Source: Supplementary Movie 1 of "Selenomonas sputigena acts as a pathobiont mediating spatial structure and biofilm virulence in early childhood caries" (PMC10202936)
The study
The authors look for plaque bacteria associated with childhood tooth decay, then grow candidate species alone or with Streptococcus mutans on saliva-coated hydroxyapatite discs, a stand-in for tooth enamel, and image them live. One candidate is Selenomonas sputigena (strain ATCC 35185), an anaerobic bacterium that carries flagella.

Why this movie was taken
It is part of the basic description of S. sputigena on the disc surface. Red marks bacterial cells, here S. sputigena; the methods stain all bacteria with SYTO82. The description mentions no S. mutans for this movie, and no green (the S. mutans colour) is seen, so it is probably S. sputigena alone. The grey background is not explained; it may be the disc surface. Single panel, live confocal imaging at 37 °C. The printed clock runs from 0 to 30 sec over 18 frames, about 1.8 s apart if evenly spaced (the methods give 2.6 s for motility imaging). Scale bar 10 µm.

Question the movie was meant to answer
How do individual S. sputigena cells behave on the saliva-coated surface over half a minute?

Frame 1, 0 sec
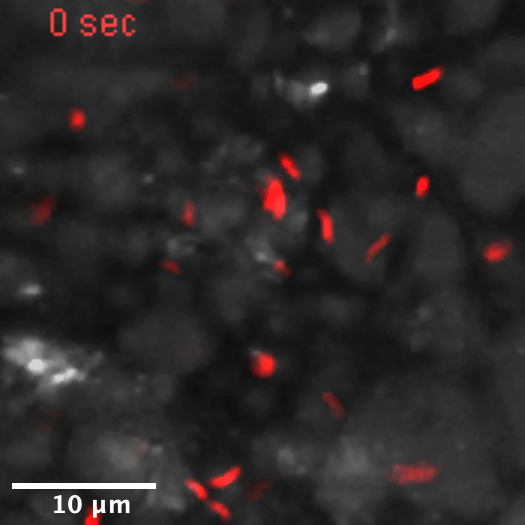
Selenomonas sputigena is a Gram-negative anaerobe from the mouth. In other work, selenomonads are crescent-shaped rods with a bundle of flagella on the concave face rather than at a pole [PMC13339959]. Each flagellum is turned by an ion-driven motor in the envelope, yet this strain, ATCC 35185, was seldom seen to swim from place to place in broth [PMC13339959], so flagella need not mean travel. Here the cells sit at an enamel-like surface, hydroxyapatite coated with salivary proteins that offer binding sites, and the grey relief is probably that mineral. The half-minute recording asks whether each cell stays bound, wobbles on a tether, swims off or travels along the surface, a choice that would shape how the species spreads and founds colonies in plaque.

At the start the population is sparse: about twenty SYTO82-stained cells, mostly single, with a loose group of three and one thicker body that may be two or more cells together. Many are short rods about 2 µm long, some slightly bent, pointing in all directions, so no shared alignment or biofilm has formed. Compact round profiles are probably rods tilted or standing on end, and dim ones may lie out of focus. A few ragged outlines could mean cells moved during the scan, but one frame cannot show motility, and SYTO82 does not reveal flagella.

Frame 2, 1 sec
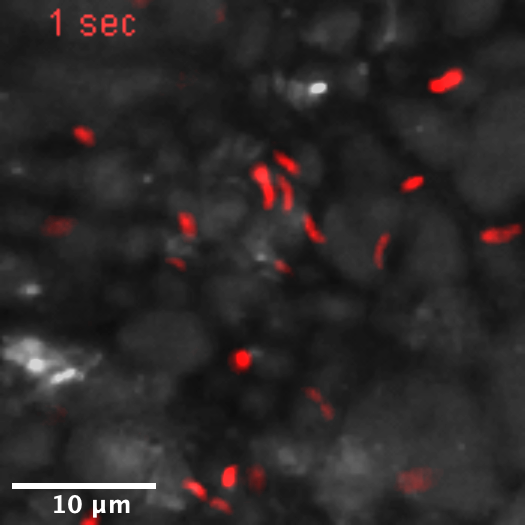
Many of the S. sputigena cells are mobile at the surface rather than firmly bound: within one interval (probably under 2 s) several move about 0.7-1.7 µm, up to most of a body length, and many also turn. They head in different directions while the mineral relief stays put, which argues against stage drift or bulk flow. The rod nearest the top right shifts sideways, the round-profile cell below centre moves the opposite way, and a short rod right of centre pivots from steep to nearly flat.

Behaviour is mixed. A dim rod near the centre does not measurably move, so it may be attached. In the group of three, two rods lying end to end, about 2.2 µm apart centre to centre, barely shift, while the third swings round beside them; one interval cannot say whether the two are held by the surface or by each other. The thick body resolves into two neighbouring curved cells, as suspected.

Flagella could contribute, but Brownian motion could give steps and turns this large in loosely held cells. Sustained travel along a path would separate the two.

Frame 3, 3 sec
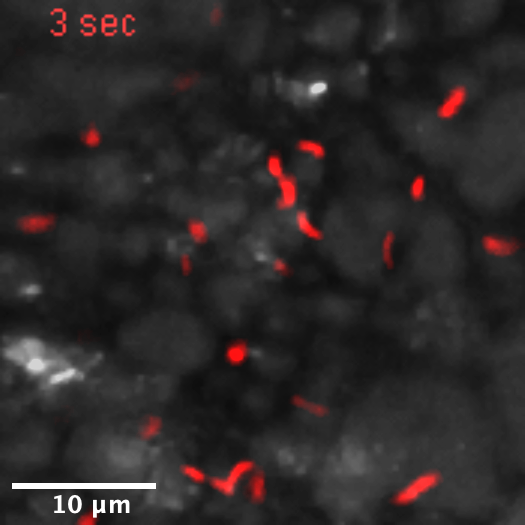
The S. sputigena cells stay restless but mostly local, turning as much as they travel. The short rod right of centre, which had swung to nearly flat, now stands steep again after moving only about 0.5 µm, so it rocks back and forth, as a loosely held or tethered cell would. The top-right rod has moved about 1.5 µm, but along a new heading, and the round-profile cell shifts only about 0.5 µm. The rod above the curved pair makes one of the longer steps, probably about 2 µm.

Contacts are of different kinds. The curved pair rearranges from side by side to nearly end to end. At the lower edge the two end-to-end rods shift together by roughly 1.2 µm and keep their spacing of about 2 µm, so they are not fixed to the mineral and may be joined, while a third rod now touches one of them. Cells also move in depth: a blurred body at lower right sharpens into a rod nearly 4 µm long. The dim rod near the centre stays put, strengthening the case that it is attached.

Changing headings and reversals still fit either flagellar activity or Brownian motion; directed travel is not established.

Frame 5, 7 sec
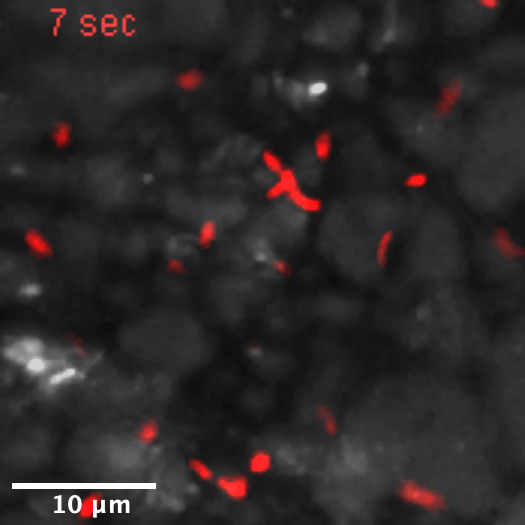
The S. sputigena cells keep moving about without committing to a path, and several exchange neighbours or focal depth. The curved cell below the central group shifts about 1.5 µm and meets it, forming a branched cluster. At the lower edge the third rod comes off the end-to-end pair, but by 7 sec another cell overlaps the pair's inner member. Contact with passers-by therefore looks reversible there, while the two end-to-end cells remain neighbours; whether the central contact reflects adhesion or just collision is open. The round-profile cell below centre fades almost completely within one step while its neighbours stay bright, so it has probably moved in depth, perhaps off the surface, rather than bleached.

Tethering of the short rod right of centre gains support, as it swings back to nearly flat within about 0.5 µm of its earlier place. The long rod at lower right turns roughly 55° in one sense over two steps. The dim central rod still holds.

The leftmost upper cell jumps about 2 µm, then barely moves sideways. Two steps of one-way turning can still be chance, so flagellar drive remains unproven, and sustained swimming across the field is not seen.

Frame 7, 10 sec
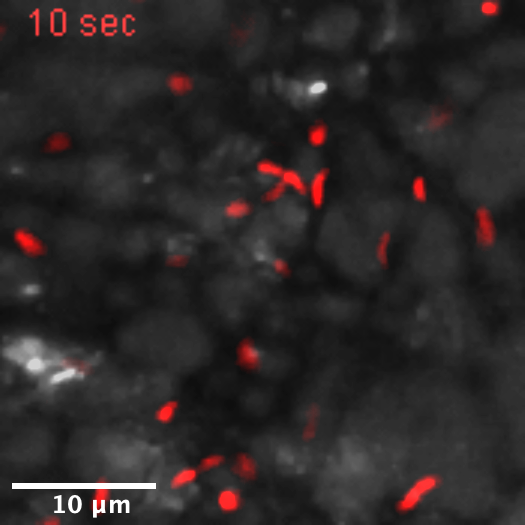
The S. sputigena cells still drift and turn close to the disc, and the central contact proves brief. The curved cell that joined the group swings from shallow to steep while touching it, then separates within about 3 s. The round-profile cell that had faded returns as a short rod about 0.8 µm from where it was last bright. If it is the same cell, it tipped or made a short trip in depth without really leaving, which argues against bleaching.

The short rod right of centre turns about 90° in one sense within roughly 0.7 µm, and the long lower-right rod about 60° within 0.5 µm, as cells held at one point could. The curved dim cell right of centre rocks only about 10° in place now, after pivoting about 40° over the first 3 s, so it is more likely held at one spot than bound along its length. The dim central rod alone looks firmly bound. At the lower edge the end-to-end pair turns as a unit by about 60°, still spaced about 2.1 µm.

The cell left of centre covers about 2.7 µm toward the group, keeping its heading for two steps. This is the nearest to directed travel so far, yet at under 1 µm/s it is slow for flagellar swimming and within Brownian range.

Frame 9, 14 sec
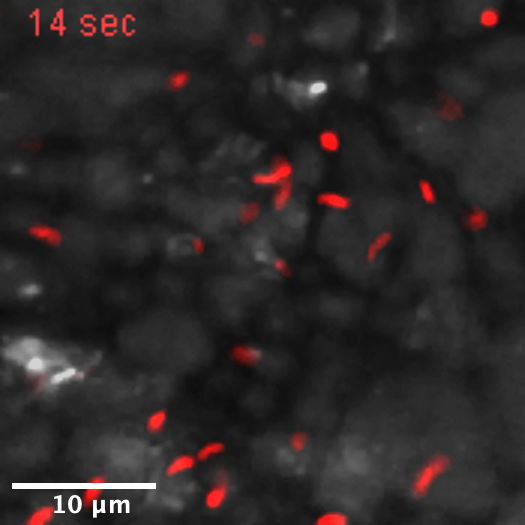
The S. sputigena cells now turn out of the surface plane as well as within it. At far right a rod nearly 3 µm long shrinks to a compact bright spot within one step, then blurs, probably tipping onto its end. Near the lower edge a round profile opens into a rod within the same step. Both support reading round profiles as upright rods.

The cell left of centre does not continue its run: it adds only about 0.8 µm and dims, which weakens the case for directed swimming there. The long lower-right rod flattens, then swings back steep, so its one-way turning was not sustained, though it also shifts about 1.1 µm and then 0.7 µm. Random rocking fits this, and weak or intermittent flagellar drive remains possible. The curved cell that left the group turns about 90° and shifts about 1.3 µm.

The dim central rod still holds, while the curved dim cell to its right pivots again, about 30° nearly in place, as expected of a cell held at one spot. The central trio stays together while its members reorient, which suggests loose contact.

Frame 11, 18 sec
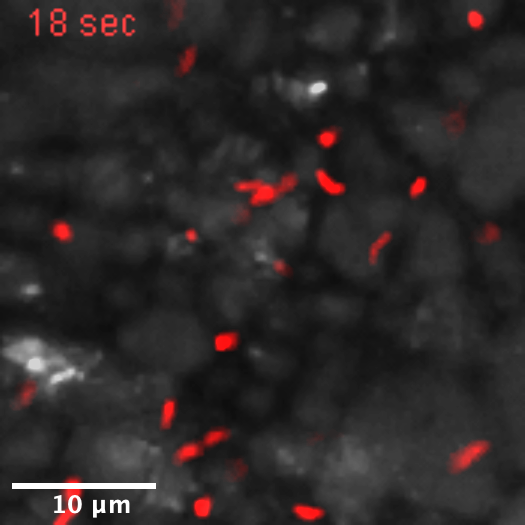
The *S. sputigena* cells keep rocking and shifting, but one now shows the clearest directed movement so far. The long lower-right rod, which had swung back and forth nearly in place, travels about 3 µm in two successive steps (about 1.9, then 1.2 µm) on a similar heading, roughly along its long axis. I compared it to a cell held at one point; any hold was loose or has released. Flagellar thrust could do this, but at under 1 µm/s over two steps, chance diffusion still could too.

Two end-to-end cells near the lower edge shift about 1 µm one way, then about 1.2 µm another, keeping their spacing and angle while neighbours move differently. They are probably joined, as adhering cells or daughters not yet separated, so not all contacts are loose.

Upper right of the central trio, a round profile opens into a rod and closes again, fitting repeated tipping. The leftmost cell reverses direction. The trio reorients but stays together, and the dim central rod still holds.

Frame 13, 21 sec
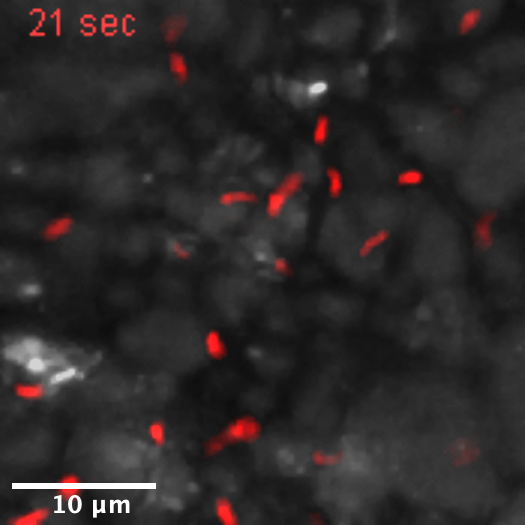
The S. sputigena population keeps exchanging cells with the fluid just above the disc, and one run outlasts the others. The long lower-right rod continues on its heading for another 0.9 µm by 19 sec, bringing its net travel to about 4.7 µm in four steps (about 7 s, 0.7 µm/s). It then slips back about 1.2 µm and fades to a blur, probably lifting or tipping out of focus. A run this straight stands out among the tracks so far and could reflect flagellar thrust, but one slow, brief case can still be chance. The dim, two-lobed rod right of the lower centre, in view since the start and almost lost near 18 sec, sharpens again as a bent rod.

The central trio breaks up: one end cell now lies about 1 µm from the other two, which still overlap, supporting loose contact. The end-to-end pair first shifts about 1 µm as a unit, keeping its spacing and angle, so a real join gains support. A third cell then meets its leading end, and by 21 sec the three blur into one body whose joint cannot be resolved.

The curved dim cell right of the centre pivots about 50° and partly back nearly in place, as if tethered, while the dim central rod still holds.

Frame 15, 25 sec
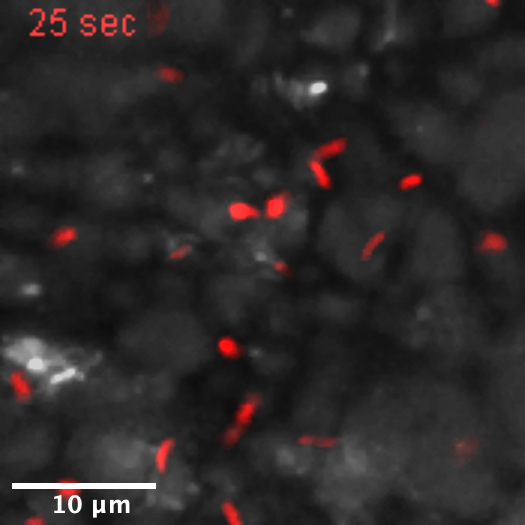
The S. sputigena cells go on colliding, tipping and rolling beside the disc, again with no sustained run. The steep rod above the central group swings nearly flat, then moves about 1.5 µm toward its curved neighbour, which is also turning, and the two now touch end to end in a V. Given earlier collisions, this contact may not last. The cell that left the trio and the overlapping two come close again, as the two shrink to a compact spot, probably tipping on end.

The lower end-to-end group turns steeper by about 30°, though it blurs midway; the third cell cannot be separated from it, so the original pair is no longer certain. The bent rod left of the lower-right blur now looks straight and shows two lobes about 1.4 µm apart, as it did at 1 sec. It may be a cell near division or two cells end to end, turned or flexed between frames.

A dim cell left of centre turns about 60° while moving about 1 µm away and back, so it is loosely confined rather than fixed at a point; the dim central rod still holds. A rod at the top-right corner, which entered from the edge at about 5 sec, moves about 1.1 µm twice and is leaving the field: too short a track to prove flagellar drive.

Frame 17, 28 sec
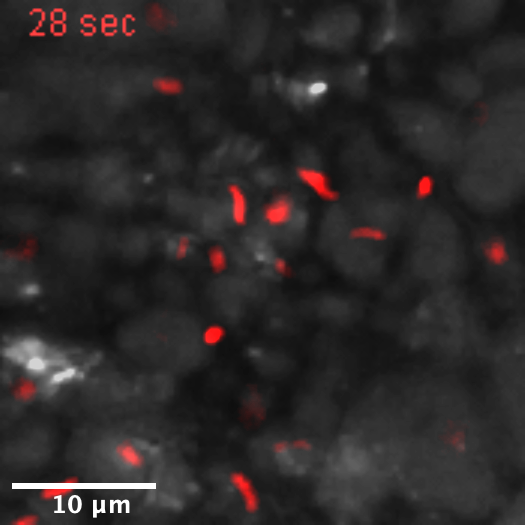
The S. sputigena cells keep sampling the surface, and the V-shaped contact above the central group lasts longer than I expected. Its two cells fold together into one compact body, then lie as an overlapping, tapered pair still touching at 28 sec, so loose adhesion now seems plausible, although 3 s cannot exclude a lingering collision.

Exchange in depth goes both ways. The lower end-to-end group fades from one end and then almost entirely, probably tipping or lifting off, while a rod appears beside the dim cell left of centre. Losses now outweigh gains: the stained signal in focus is about 30% below its peak near 19 sec, while the fixed central rod and the mineral relief keep their brightness, so cells are leaving the focal layer or the field rather than bleaching. The dim cell left of centre pivots about 50° and drifts about 0.6 µm.

The curved dim cell right of centre and its short neighbour turn about 60° and 50° over two steps, in opposite senses, which argues against a shared flow. A curved rod at lower left moves about 2.5 µm, mostly sideways while turning, so simple end-on swimming does not describe it. Flagellar drive remains unresolved.

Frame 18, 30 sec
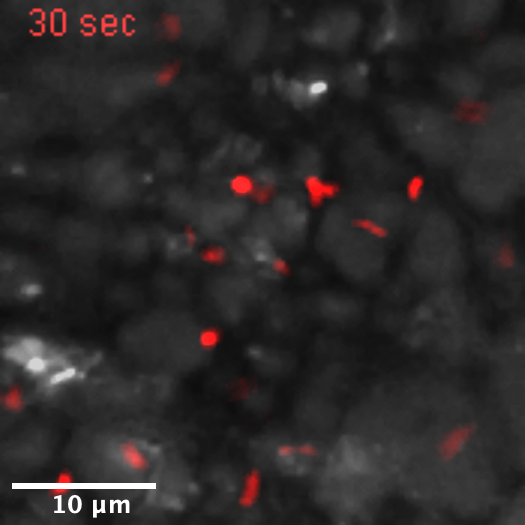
The S. sputigena cells end the recording still pivoting, tipping and changing depth. The curved rod in the central group becomes a compact bright spot near its former upper end, probably standing upright on that pole, while the overlapping cells beside it dim and shift about 1.5 µm. The lower-right blur becomes a rod again, so that cell probably never left for good.

The crossed pair above the group opens into a three-armed shape without separating. About 5 s of contact while reorienting makes loose adhesion more likely than a passing collision, without proving it. Left of centre, one rod turns nearly 90° within about 0.4 µm, while its dimmer neighbour shifts about 1 µm; the dim central rod holds throughout.

Over half a minute most cells linger near the surface and few look bound, although the stained signal in focus is now about 40% below its peak near 19 sec, as more cells tip, lift or leave. Headings show no memory from one step to the next across the cells that can be followed, and a typical step of about 0.6 µm is smaller than a free rod would make by Brownian motion alone. The surface therefore seems to hold the cells back. Flagellar drive is still unproven: frames nearly 2 s apart would alias fast spinning and could miss brief swims.

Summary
*S. sputigena* cells on this saliva-coated, enamel-like surface form a sparse, dynamic population. Most remain near the disc while shifting, turning and tipping; few look bound. At 0 sec about twenty SYTO82-stained cells lie mostly singly. By 1 sec several have moved up to most of a body length, in unrelated directions while the mineral stays still, which argues against drift or shared flow. A short rod right of centre swings back and forth within about 0.5 µm of one place for the whole half minute, as if tethered, while a dim central rod does not measurably move. Other cells leave focus and return, and round profiles opening into rods around 14 sec suggest upright cells. Contacts vary: a central collision ends by 10 sec, a trio breaks by 21 sec, and an end-to-end pair stays about 2 µm apart and moves together from the start to about 19 sec, after which a third cell obscures it. At 25-30 sec another two cells stay in contact while reorienting. From 19 to 30 sec the stained signal in focus falls by about 40% with no bleaching of the fixed rod, so cells tip, lift or leave.

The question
The movie answers partly. It shows clearly that individual cells are mobile near the surface: most reorient, make short moves and change depth, some seem tethered, and one stays fixed. This fits the authors' own description of a tumbling, multi-directional motion by cells that remain attached. Among 14 moving cells that could be followed, the typical step is about 0.6 µm per 1.8 s and successive headings are unrelated. Their spread grows in proportion to time at first, at about 0.09 µm²/s, and seems to level off after about 14 s, when fewer tracks remain. That is roughly a quarter of the diffusion calculated for free rods of this size in water, so Brownian motion slowed by the surface is enough to explain most of it. Other work found that this strain seldom travels in broth [PMC13339959], while firmly adhering cocci jiggle by only tens of nanometres [PMC5491521], so most cells here are not firmly adhered. Packed cells beside *S. mutans* in the companion movie barely shift in the same time, so the movement here is not an imaging effect. The movie does not show what drives it: flagella are unlabelled, there are no killed or non-flagellated controls, and sampling near 1.8 s would miss rapid spinning or brief swims.

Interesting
First, the long lower-right rod rocks for 9 s, then travels about 4.7 µm in four nearly straight steps from 12 to 19 sec, roughly along its axis for at least the middle two, before slipping back and blurring. It could be a brief flagellar run or sliding, but it is the one such case picked from many tracks, so chance remains a serious alternative (low confidence in drive). Killed cells, fast imaging and a flagellar mutant, if available, would test this.

Second, the short rod and the curved dim cell reorient repeatedly with little net travel (0.6 and 1.4 µm in 30 s). Attachment at one spot, perhaps to salivary proteins, could precede firm adhesion (moderate confidence in confinement, low in cause). Fast imaging with labelled flagella, on coated and bare discs, would separate motor rotation from Brownian rocking and test the binding.

Third, the end-to-end pair keeps its spacing for about 19 s while the trio separates, and a dim rod at lower right of centre repeatedly shows two lobes about 1.4 µm apart. Unfinished division or pole adhesion could explain both (moderate confidence in a join). A membrane dye would show a septum; mixing two separately labelled populations would reveal adhesion between unrelated cells.

